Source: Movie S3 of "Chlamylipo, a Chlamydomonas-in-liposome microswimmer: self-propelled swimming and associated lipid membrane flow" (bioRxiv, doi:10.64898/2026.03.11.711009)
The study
The authors enclose the green alga Chlamydomonas reinhardtii, which swims with two flagella and can respond to light, inside giant liposomes ("chlamylipos"). They film the liposomes, their membrane and the surrounding fluid to study how the enclosed cell affects them.

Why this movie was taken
It belongs to the phototaxis experiment. One chlamylipo is filmed in phase contrast on an inverted microscope (40x objective). Green LED light (525 nm) comes from the left side of the image until 17.2 s, then from the right until 37.7 s. Observation light is restricted to wavelengths above about 630 nm, chosen so as not to induce phototaxis. Wild-type strains cc124 and cc125 are listed; which one is used here is not stated. Single panel; no fluorescence is shown. The coloured line drawn on the image is the track of the chlamylipo's centre of gravity; its colour scale is not explained. Recorded at 30 fps, played in real time, about 38 s, no printed clock. Many successive frames are duplicates. Scale bar 10 µm.

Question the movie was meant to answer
Does the direction of the light affect the movement of the chlamylipo, and if so, how?

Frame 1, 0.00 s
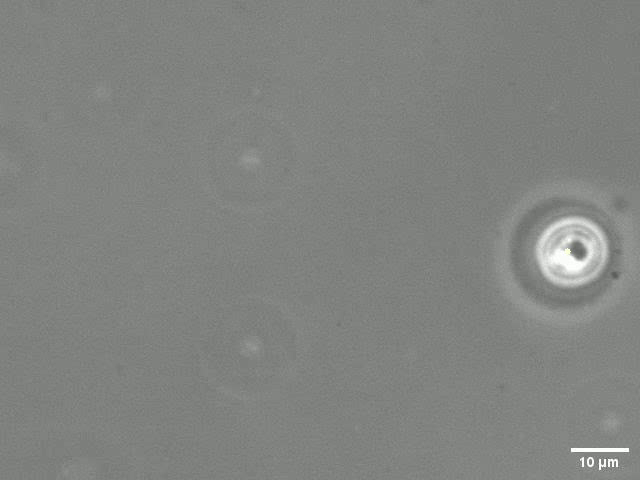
The system is a swimmer sealed inside a bag: a Chlamydomonas cell enclosed in a giant liposome, so its two flagella beat against enclosed fluid and a soft lipid membrane, not open water. In free cells, the body rotates as it swims, sweeping its eyespot past the light. Channelrhodopsins beneath the eyespot's carotenoid layers convert that modulation into calcium-dependent changes in the balance of the two flagella, which steer the cell toward or away from the light. cc124 carries agg1 and usually swims away from light (PMC8309459), whereas cc125 often swims toward it, so the unstated strain leaves the expected sign open. Light at 525 nm does drive phototaxis in this alga (PMC8309459), while the red observation light should not.

The experiment asks whether this steering survives enclosure. To move the whole liposome, the flagella must pass force to the outside fluid through the membrane, probably by deforming it or making it flow.

At the start, the light comes from the left and the chlamylipo sits near the far, right side of the field. The liposome is the dark, nearly round disc, about 20 µm across. The bright-rimmed body inside is the cell, slightly defocused at about 12 µm and about 1 µm off-centre, away from the light. Flagella and membrane protrusions are not resolved, and the track is only a point, so neither motion nor a light response can be judged yet.

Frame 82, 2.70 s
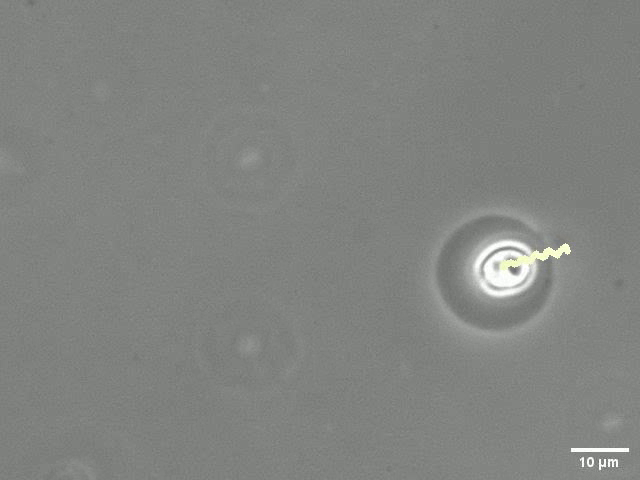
The enclosed cell is now apparently driving the whole liposome toward the light: vesicle and cell travel together about 13 µm leftward in 2.7 s, nearly 5 µm/s. Free Chlamydomonas swims at around 100 µm/s (PMC7616094), so little of the flagellar thrust seems to reach the outside fluid. The track zigzags about twice a second, within the 1.5–2.5 Hz at which free cells rotate (PMC7616094), and the cell's internal features shift as it goes. The cell is probably still rolling and beating in there, transmitting a periodic push through the membrane. Flagella and individual membrane protrusions remain unresolved.

As focus sharpens, the cell appears as a bright oval about 10 µm long that sits off-centre, toward the trailing side of its liposome, leaving more lumen ahead of it than behind.

The heading, some 15° off the light axis, fits positive phototaxis, but a chance heading or fluid drift could match it; reversing the light will be the test.

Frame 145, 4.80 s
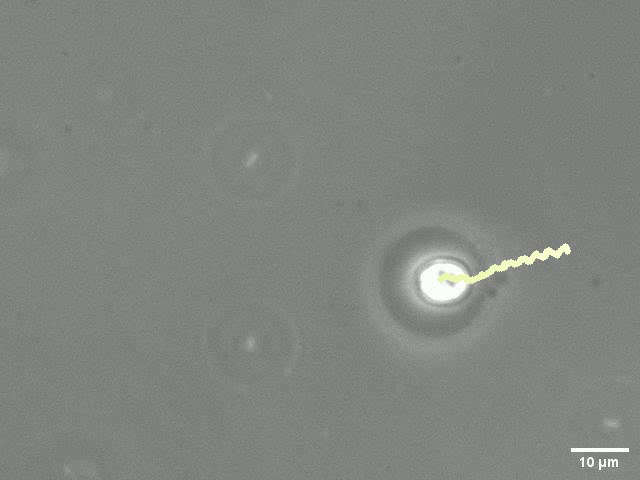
The enclosed cell keeps propelling its liposome toward the light. It covers another 10–11 µm in 2.1 s, about 5 µm/s, without a stop or reversal. At about 3.8 s the heading turns some 20° from oblique to nearly parallel with the light axis. That would fit a phototactic correction, though one small turn could be chance.

Out-of-focus objects elsewhere stay put, ruling out stage movement. A free speck 20–25 µm behind follows at about 2 µm/s, less than half the liposome's speed: the swimmer may be entraining it, or a slow current may carry both, so drift alone explains the motion poorly.

The cell remains toward the rear, leaving about 7 µm of lumen ahead, where its flagella probably beat and pull fluid along the membrane, although neither is resolved. The zigzag flattens, perhaps because the cell wobbles less; the loss of internal detail is mostly refocusing.

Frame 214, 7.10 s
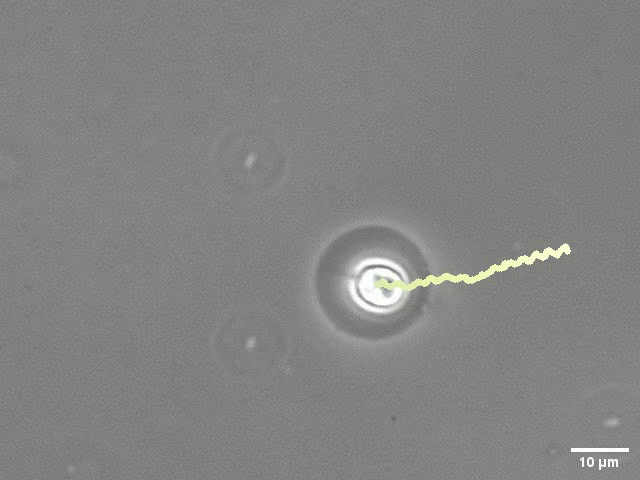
The enclosed cell keeps its liposome on course toward the light, adding about 11 µm in 2.3 s, again nearly 5 µm/s with no stop. The heading averages within a few degrees of the light axis but swings some 10–15° to one side and then toward the other, and small wiggles persist. That average alignment makes the turn at 3.8 s more convincing as steering, though loose steering, and the light has not yet changed direction.

With the membrane back in focus, the liposome looks round and about 20 µm across, with no large protrusion. A rigid, force-free shell could not keep swimming this way, so thrust probably escapes through small or rapid membrane deformations or through lipid flow. Because a bilayer resists changes in area, simple front-to-back flow is unlikely; any flow would have to recirculate.

The cell remains slightly rearward. A faint line ahead of it may be a flagellum, which would fit flagella-first swimming, but one faint line cannot establish this or show beating.

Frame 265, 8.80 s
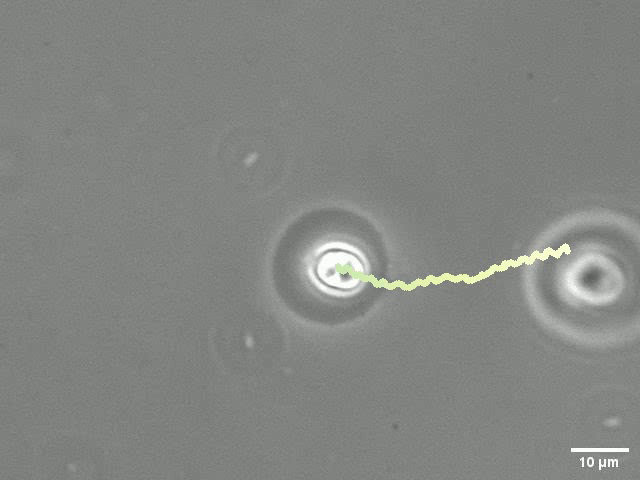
The enclosed cell still pushes its liposome toward the light at about 4.6 µm/s, but less directly: soon after 7.1 s the path bends to run some 20° off the light axis. This weakens the earlier argument from alignment, although a helical or imperfectly corrected phototactic path could wander this much.

The cell's long axis alternates between tilted and nearly parallel to the light, its internal features shift, and the track zigzags, all about 1.9 times a second. A rolling, rocking cell therefore probably produces the liposome's wobble. The membrane answers too: both flanks of the liposome swell by about 0.1 µm nearly four times a second, twice per roll, while its front hardly changes. A pair of flagella pushing the membrane outward would do this each time their beating plane turns through the plane of view, although changes in the cell's own halo may add to it.

From about 8.1 to 8.6 s a dark spot just outside the membrane slides along the trailing rim toward the rear pole, as a particle or bud carried by moving lipid would.

By 8.53 s an out-of-focus body enters from behind, moving toward the light at 30–40 µm/s. That speed suggests an active swimmer, perhaps a free cell or another chlamylipo; stationary background objects argue against bulk drift.

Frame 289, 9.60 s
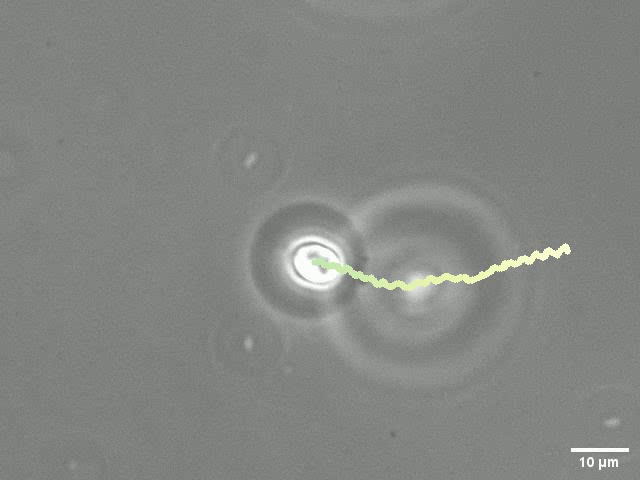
The enclosed cell keeps driving its liposome toward the light, covering about 4 µm in 0.8 s (roughly 5 µm/s). The path still runs 15–20° off the light axis, so no steering correction is visible yet.

The second swimmer covers about 30 µm in the same time, nearly 40 µm/s in projection, and its path bows sideways by several micrometres and back. That curve suggests helical swimming, and the cell's steadily widening rings show it changing depth. Its speed favours a free cell, though blur could hide a liposome. Its leftward travel fits positive phototaxis, but one neighbour is weak evidence. It overlaps the chlamylipo's rear only in projection, with no visible deflection.

From 9.07 s a dark speck rides on the liposome's trailing rim and by about 9.4 s has slid roughly 2 µm along it toward the rear pole, while a second speck shows on one flank. A particle stuck to a motionless membrane would not slide, so the lipid probably flows or the membrane turns, although the speck may only be loosely held.

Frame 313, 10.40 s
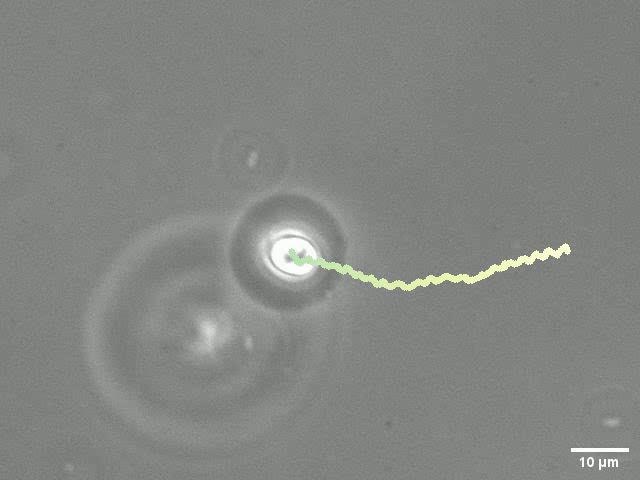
The enclosed cell keeps driving its liposome toward the light at about 5 µm/s, adding roughly 4 µm, but the course stays some 20–25° off the light axis, so no correction is visible. Its long axis keeps rocking and its internal features shift, consistent with continued rolling. The sideways hook at the end of the track is at least partly real: between about 10.1 and 10.5 s cell and liposome both shift about 1 µm off to one side. That is little more than the oblique course predicts.

The neighbour now overtakes the chlamylipo, travelling about 36 µm at roughly 45 µm/s. It crosses beside the enclosed cell in projection, yet the liposome keeps its speed and shape, and a small stationary particle stays put as the image passes over it. The sidestep points away from the passing swimmer, but it is too small to tell a push from ordinary wobble. The two swimmers are probably at different depths, interacting weakly at most. Both still head lightward, an agreement that modestly favours phototaxis.

The dark speck is no longer traceable; the trailing rim shows only changing irregularities, leaving membrane flow unproven here.

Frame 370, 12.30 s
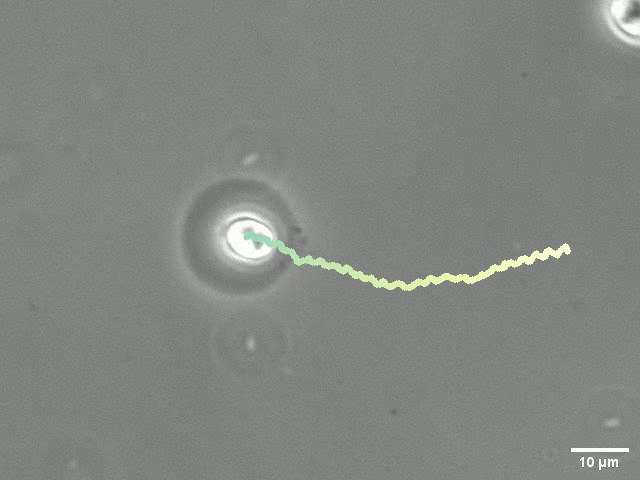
The enclosed cell keeps driving its liposome lightward, about 8–9 µm in 1.9 s (4.6 µm/s), and has begun to correct its course. The error peaks at about 25° near 11 s and shrinks to under 15° by 12 s, six rolls or so after it first appeared, so steering is present but slow. Cell tilt and internal spots keep changing, consistent with continued rolling.

A free speck well away from the liposome wanders without following it lightward, which further weakens bulk drift as an explanation. The fast neighbour leaves still heading lightward. From about 12.1 s another cell, in focus and without a visible liposome, enters at the edge farthest from the light and already moves obliquely lightward.

Dark spots recur on the trailing rim. One appears on a flank near 11.2 s and slides toward the rear, and by 12.30 s spots project slightly beyond the rim near the rear pole. They could be membrane buds or particles gathered there by rearward surface flow; their sliding makes fixed adhesion alone less likely.

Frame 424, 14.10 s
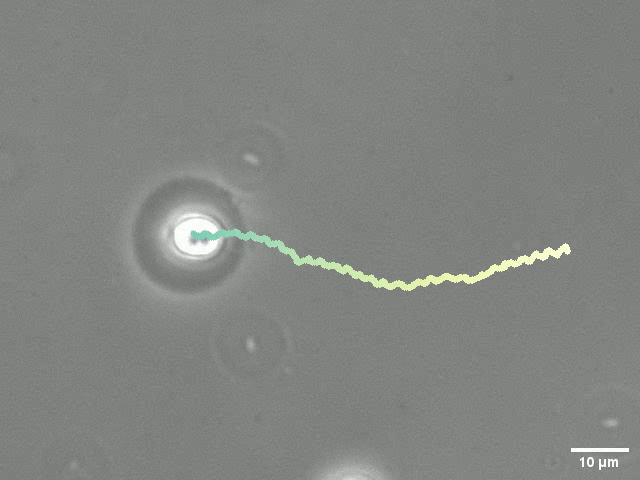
The enclosed cell now brings its liposome back in line with the light, still at nearly 5 µm/s (roughly 9 µm in 1.8 s). The turn that began just before 12.3 s finishes by about 12.8 s, after which the course stays almost parallel to the light axis until about 14 s. This late realignment resembles the turn at 3.8 s and fits weak steering of a slow, heavy load over many body rotations, though wandering remains possible until the light reverses.

The zigzag continues at about two per second, with the cell's internal spots shifting in step with continued rolling. A faint line recurs in the lumen ahead of the cell, as a leading flagellum would if it came into view at one phase of the roll.

The dark rear-rim spots keep sliding round the rear pole until about 12.9 s, then fade. Membrane rotation, flow or defocus could each end the sighting, so they do not look like a lasting bud.

The sharp neighbour leaves within 0.3 s, crossing obliquely at roughly 60–70 µm/s. Its path has a clear lightward component, so it too agrees, weakly, with positive phototaxis.

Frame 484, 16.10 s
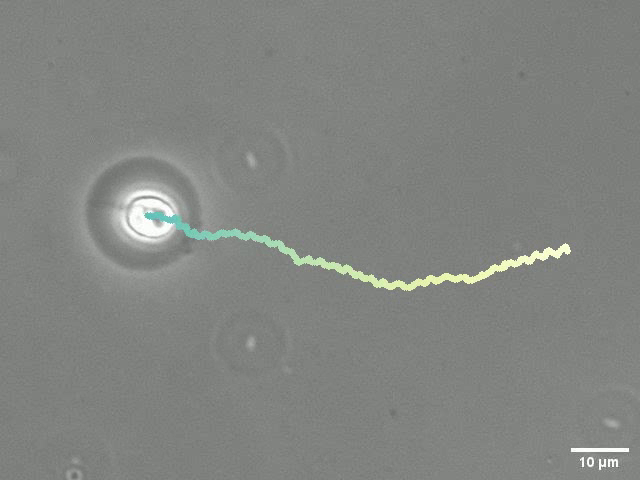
The enclosed cell keeps its liposome heading lightward at about 4.6 µm/s (about 9 µm in 2.0 s), but less steadily than before. Soon after 14.4 s the course veers some 45° off the light axis, then from about 15.4 s returns to within roughly 10°. The cell's long axis tilts in the same direction as the path during the veer, so the liposome probably follows wherever its driver points.

A free cell, sharply focused and without a visible liposome, passes lightward at 50–70 µm/s, coming within about 35 µm. The veer, away from this neighbour, overlaps the pass. Breaststroke swimmers push fluid out sideways, so its flow may have contributed, but one coincidence cannot separate that from wandering.

A faint line again crosses the lumen ahead at 16.10 s, modestly strengthening the flagella-first reading. From about 15.3 to 16.1 s two dark spots slide together along the trailing rim, past the rear pole and in the same sense as earlier ones. Fixed debris would not do this; lipid flow or a turning membrane would.

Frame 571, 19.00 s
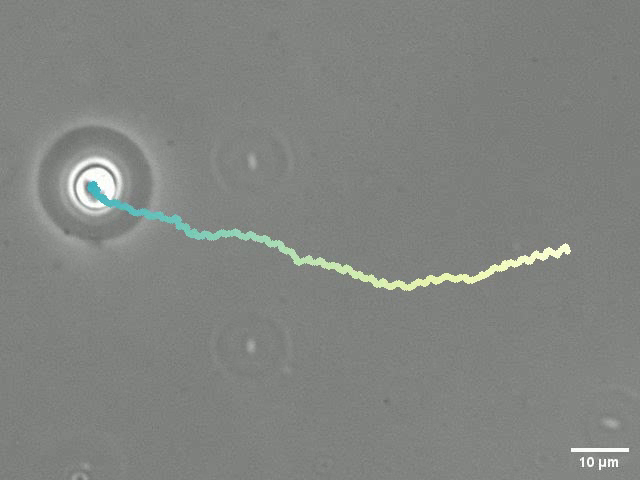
The enclosed cell begins to swing its liposome off its old course after the light switches sides at 17.2 s. Before the switch the vesicle still travels about 5 µm/s toward the left source. From about half a second afterwards its projected speed falls steadily to just under 2 µm/s, and from about 18 s its path bends until, by 19.00 s, it runs nearly at right angles to the light axis. The turn develops over about a second, or roughly two body rotations, which fits phototactic steering. However, the cell was already somewhat tilted at 17.07 s, and the liposome has not yet headed toward the new source.

The cell's outline shrinks from an oval to nearly a circle by 19.00 s, so it is probably pitching end-on, out of the focal plane. Part of the slowing may therefore be motion in depth.

The dark rim spots appear successively farther around, from the old rear to the new one, as if lipid flow gathers them behind the swimmer or the membrane turns with it. A faint line ahead of the cell at 18.03 s tilts with its axis, again suggesting a leading flagellum.

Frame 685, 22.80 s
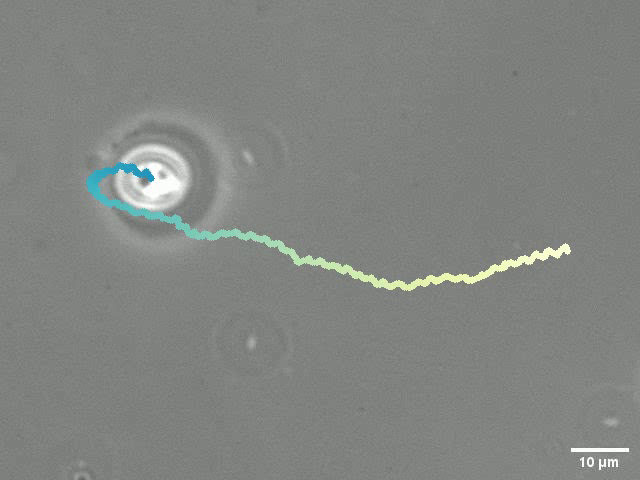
The enclosed cell completes a U-turn and now carries its liposome toward the new light source, the strongest evidence so far that phototactic steering survives enclosure. The vesicle creeps at about 1.5–2 µm/s until 20.3 s, then bends round and returns at about 4 µm/s, ending 10 µm nearer the new source. The cell looks nearly circular during the slow phase and oval again afterward. It therefore probably turned end-on through depth, so the projected slowing exaggerates any real loss of speed.

The cell again lies toward the trailing side with a wider lumen ahead, which favours a reoriented forward swimmer over one simply backing up. Rim spots have travelled round with the turn and now sit near the new rear, still consistent with lipid flow or membrane rotation.

Nearby background objects barely move, so drift cannot explain the reversal. The turn's timing, soon after the switch, and its new direction both fit positive phototaxis. A spontaneous turn remains possible from one trial, so persistence matters next.

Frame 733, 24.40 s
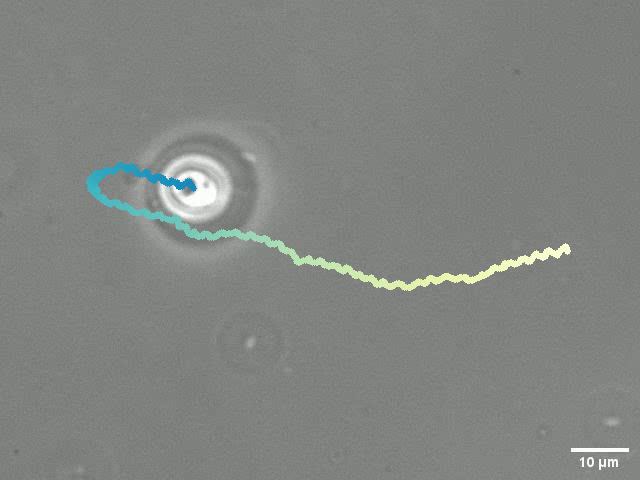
The enclosed cell now keeps its liposome heading toward the new light source, the persistence I was waiting for. It adds about 7 µm in 1.6 s (roughly 4.6 µm/s), within about 15° of the light axis. Projected speed is back to its pre-switch level, which fits the earlier slowing being a turn through depth rather than lost propulsion. The zigzag and shifting internal spots also persist, consistent with a cell still rolling as it swims, with a wider lumen ahead of it than behind.

A stationary particle reached by the leading membrane is not pushed, so it probably lies at another depth, and its stillness again argues against drift.

A dark spot just behind the trailing rim roughly keeps pace with the liposome from about 23.6 s. This favours something attached or tethered, such as debris or a membrane bud, over free debris left behind, but does not show lipid flow.

A defocused swimmer crosses the far edge at nearly 60 µm/s, almost perpendicular to the light, so neighbours remain poor evidence for phototaxis.

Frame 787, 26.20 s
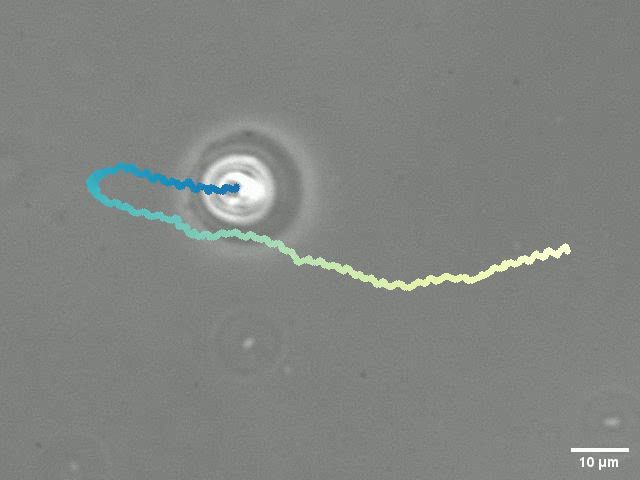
The enclosed cell holds its liposome on course toward the new light source and aligns it more closely. It adds about 7–8 µm in 1.8 s (just over 4 µm/s), and the path flattens from roughly 15° off the light axis to nearly parallel from about 25 s. A second late realignment resembles the one near 12.6 s, and two opposite, sustained headings under opposite lights strengthen the case for positive phototaxis in this one vesicle.

A dark internal feature at the cell's rear shows at 25.30 s and 25.90 s but is much weaker at 25.60 s, consistent with continued rolling about twice a second.

The stationary particle now lies within the liposome's outline yet is still not dragged along, confirming that it is at another depth and that the fluid is not carrying everything.

Dark spots appear at different points on the trailing rim, and one by 26.20 s near its flank. I can no longer treat them as one attached object; lipid flow, membrane rotation or several particles all remain possible.

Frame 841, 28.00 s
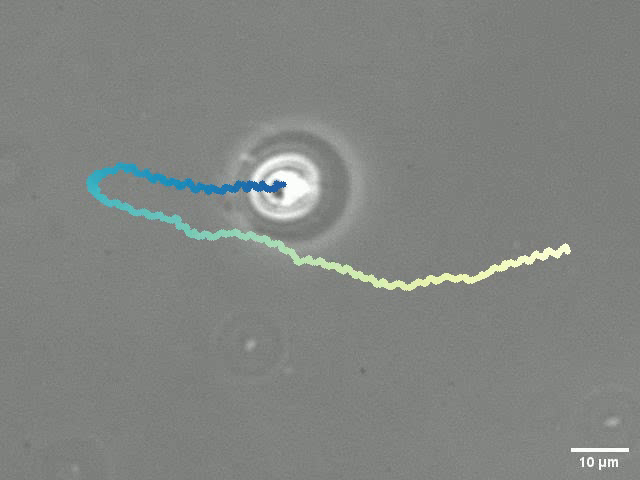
The enclosed cell keeps carrying its liposome toward the new light, adding about 8 µm in 1.8 s (4.6 µm/s) within a few degrees of the light axis. Net travel back toward the new source since the U-turn is now over 30 µm. Such sustained alignment favours steering over a chance turn, though this is still one reversal in one vesicle. A free speck below jitters but gains no net distance, so drift does not explain the run.

The small zigzag continues. A dark internal feature shows near the cell's front at 26.50 s and 27.10 s but not at 26.80 s, consistent with rolling about twice a second. The lumen remains about twice as deep ahead of the cell as behind.

From 27.4 s a dark spot sits near the trailing rim and then seems to lag behind it, more like passively trailing debris than a fixed bud. The bright body that emerges at the rear flank from 27.7 s is the stationary background particle that the liposome has been passing, left behind unmoved. The leading rim looks smooth; the spots keep to the rear half, which rearward lipid flow could explain.

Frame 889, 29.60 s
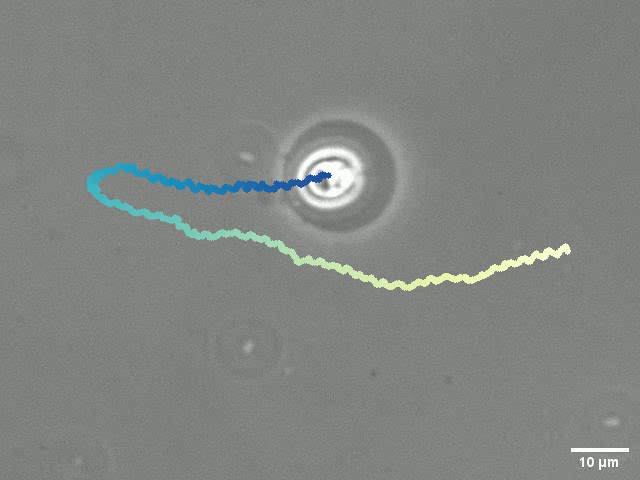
The enclosed cell keeps propelling its liposome toward the new source, adding about 8 µm in 1.6 s (about 5 µm/s). However, the course bends at about 28.3 s to run some 12–15° off the light axis. Steering thus remains approximate, as on the outward leg: deviations of this size have been corrected before, but no correction shows yet. The cell's long axis alternates between tilted and nearly parallel to the light every 0.5 s or so, fitting continued rolling, and the wider lumen still lies ahead of it.

The stationary background particle stays put as the liposome leaves it, so the two were never attached and the fluid is not carrying everything.

A dark spot behind does follow, at about 4 µm/s, with its gap to the rear widening by only 1–2 µm. It is probably drawn along in the swimmer's wake or by a thin tether; free specks elsewhere only jitter, so bulk drift would not explain it. It says little about lipid flow.

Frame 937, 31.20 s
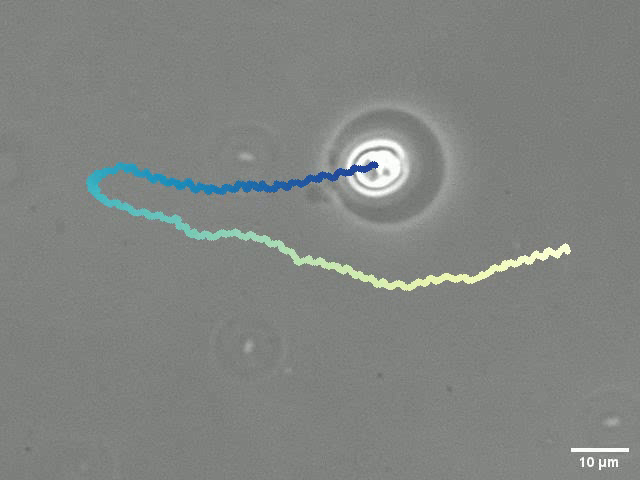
The enclosed cell keeps driving its liposome toward the new source, slightly faster if anything, covering 8–9 µm in 1.6 s (just over 5 µm/s). The course stays 10–15° off the light axis, so the correction I was watching for has not appeared, and steering remains approximate.

Dark features inside the cell swap between its two flanks at roughly 0.27 s intervals, giving a cycle of about 0.53 s that fits the zigzag. This is the cleanest sign yet that the cell rolls about its long axis, which would let its eyespot scan the light. The rate lies within the range for free cells, so the bag barely slows the roll. The lumen ahead is still about twice as deep as that behind.

The dark spot behind the liposome now keeps full pace with it, and its gap no longer widens. A thin tether therefore looks likelier than wake drag, since free specks elsewhere move only 1–2 µm. Other spots appear briefly on opposite sides of the rear rim, leaving lipid flow unproven here.

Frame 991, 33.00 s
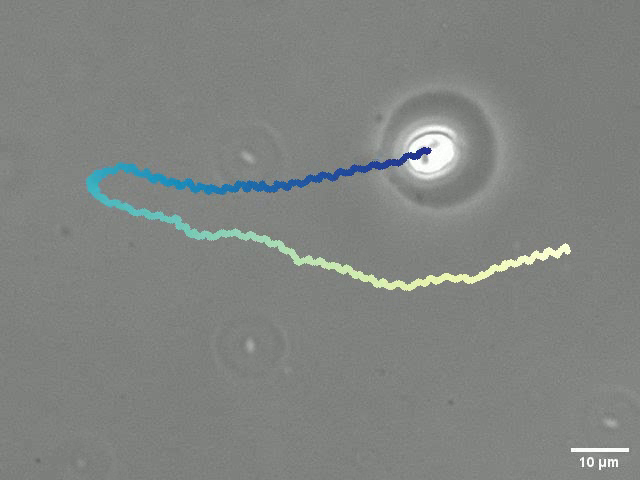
The enclosed cell keeps carrying its liposome toward the new source at a steady 5 µm/s or slightly more (about 9.5 µm in 1.8 s), but it still has not corrected its course, which now runs 15–20° off the light axis. The cell's long axis tilts the same way by 33.00 s, again fitting a liposome that goes where its driver points. The error has lasted nearly 5 s, or about ten rolls, so the steering tolerates errors of this size. Background particles shift by well under 1 µm, so drift does not explain the run.

A dark feature near the cell's front shows at 32.10 s and 32.70 s but not between, consistent with continued rolling.

The trailing spot keeps pace until 31.8 s, then fades, so the tether idea cannot be tested further. Spots then appear on both rear flanks, with one nearly 2 µm outside the membrane by 33.00 s. They could be several loosely held particles or tethered buds; none traces lipid flow. The cell keeps its rearward seat, its centre about 1.6 µm behind that of the liposome, so the lumen ahead stays about twice as deep as that behind.

